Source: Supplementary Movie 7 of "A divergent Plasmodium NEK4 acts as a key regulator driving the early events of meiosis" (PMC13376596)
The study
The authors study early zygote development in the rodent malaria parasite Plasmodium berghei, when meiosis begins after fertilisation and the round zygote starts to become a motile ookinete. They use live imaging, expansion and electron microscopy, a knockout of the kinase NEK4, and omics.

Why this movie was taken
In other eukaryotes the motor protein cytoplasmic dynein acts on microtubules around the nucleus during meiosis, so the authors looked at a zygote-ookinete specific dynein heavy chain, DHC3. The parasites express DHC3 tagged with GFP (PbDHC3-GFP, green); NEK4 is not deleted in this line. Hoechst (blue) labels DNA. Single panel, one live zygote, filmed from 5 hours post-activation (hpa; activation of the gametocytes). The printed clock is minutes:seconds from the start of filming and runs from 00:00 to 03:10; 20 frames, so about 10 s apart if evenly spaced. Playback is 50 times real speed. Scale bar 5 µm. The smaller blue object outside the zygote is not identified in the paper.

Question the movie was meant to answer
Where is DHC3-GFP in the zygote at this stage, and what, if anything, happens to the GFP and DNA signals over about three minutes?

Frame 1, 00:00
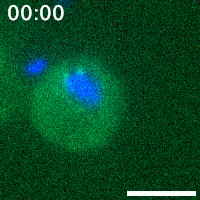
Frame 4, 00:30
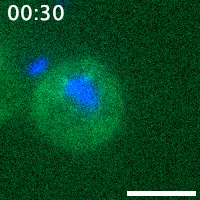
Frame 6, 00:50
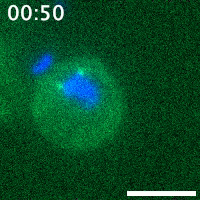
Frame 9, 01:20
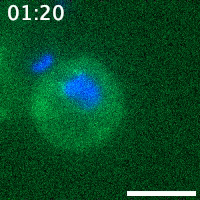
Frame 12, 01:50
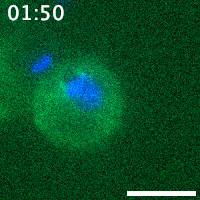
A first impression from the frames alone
Two DHC3 sites stay paired on one face of the nucleus for three minutes instead of taking up opposite poles. Seen: DHC3-GFP fades and returns at the same two sites beside the DNA. They lie roughly 1.2-2 µm apart, both on one face, and the line between them turns with the DNA. No comparable focus appears at the far end. Known: dynein can gather at microtubule-organising centres or at envelope sites coupled to chromosome ends. Inference: a side-by-side pair that does not become bipolar fits duplicated, unseparated organising centres or two envelope attachment clusters better than the poles of a fully opposed spindle. It could be a clustered meiotic arrangement specific to this stage. A third site out of the plane would be missed.

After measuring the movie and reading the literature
Two dynein spots stay paired on one side
In one malaria zygote filmed during early meiosis, the motor protein DHC3 sits at two spots about 1.5 micrometres apart on the same side of the nucleus for three minutes, which is where the paper's own model places the two duplicated microtubule organisers at this hour.

The limits come first. This is one cell in one movie, in a single plane, with no second marker. What the two spots are, and what they do, is untested.

Movie 7 shows a zygote five hours after activation, in early meiosis. The first reader saw DHC3-GFP at two sites on one side of the nucleus. That is real. A blind detector finds the close, same-side pair in 19 of 20 frames, and in the twentieth the second site is just below threshold. Sites predicted from neighbouring frames outshine the arc between them in 18 of 18 frames, so this is not a continuous cap in the plane of view. The spacing is a median 1.53 µm without a trend, and the sites subtend about 69° at the DNA centre. A third site appears fleetingly in three frames, each time elsewhere, and a half-strength far site would usually be missed. The pair turns in the same direction as the DNA but about twice as far, so close coupling is only partly supported. The fading cannot be separated from focus change.

The contrast 'instead of taking up opposite poles' overreaches. Three minutes is too short, and the hour is too early. The paper's Fig. 6 draws two MTOCs on one side at two to six hours and opposed ones only at six to eight. Expansion microscopy shows MTOCs duplicated at two hours and close together at four, with a spindle-like structure between them. ARK2 foci take eight to ten hours to reach opposite sides. A short spindle between close poles remains possible.

The pair is also already pictured. Supplementary Fig. 5c marks two DHC3 foci in three of its four stills from two to six hours, on one flank at four and six hours. Its five-hour still, however, has one elongated patch. Movie 6, at three hours, gives a close pair in only 2 and 5 of 80 frames in its two zygotes. So a pair is not constant between cells or times; duplication between these ages could explain that, but different cells were compared.

My reading is that DHC3 gathers at, or beside, duplicated MTOCs still separating (about 75%). Envelope clusters joined to chromosome ends, or microtubule contacts elsewhere, are the rivals. What is left as new is persistence and spacing in one cell, a small extension of a shown result. Volumetric DHC3 imaging with an MTOC marker would settle it.

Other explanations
1. Two envelope clusters joined to chromosome ends (SUN/KASH type), about 12%. For: the paper and Fig. 6 suggest dynein with SUN on the envelope. Against: no telomere or SUN marker; exactly two sites matches MTOC number.
2. Dynein at contact points of perinuclear microtubules away from the MTOCs, about 10%. For: such microtubules are shown; crescents in Movie 6 and wide spacing in the 2 hpa still. Against: two compact sites kept for three minutes.
3. A ring or cap seen in one section, about 3%. Against: trough between sites in 18/18 held-out frames. A small ring seen edge-on is not excluded without z.
4. Noise, compression or Hoechst bleed-through: rejected. Held-out test 18/18, no green saturation in the cell, green lower over the DNA than around it.
5. A fully opposed spindle: not supported by the 69° geometry. A short spindle between close poles is compatible, so the finding does not argue against spindle poles as such.

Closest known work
Nearest: PMC13376596 (source, opened): paired DHC3 foci in stills, close duplicated MTOCs, and a model with both on one side at this hour. Left as new: only the three-minute persistence and the 1.5 µm spacing in one cell.
PMC10499817 (opened): ARK2-GFP, one or two foci at 2 h, moving to opposite sides over 8-10 h. Same arrangement and slow timing, different protein.
PMC13439184 (opened): meiotic MTOC duplicates by 2-4 h, kinetochores reach a bipolar spindle configuration between 4 and 8 h. No dynein.
PMC7591757 (opened): kinesin-5 single focus at 1.5-2 h, later on spindle and poles.
PMC12822446 (opened): four centriolar plaques per nucleus at stage VII; later, by electron microscopy.
The P. yoelii DHC3 paper (Liu et al. 2024) was not found by my searches; known only as quoted in the source and review file.

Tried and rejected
Cap in the image plane: trough in 18/18 held-out frames. A persistent third site: transient only, 3/20 frames at different places. Separation of the sites during the movie: no trend, p 0.47. Rigid turning with the DNA: only partly supported. Coordinated blinking: r 0.31, p 0.19. A stable pair in Movie 6: 2/80 and 5/80 frames. My first peak-versus-midpoint test was circular and was replaced by the held-out test.

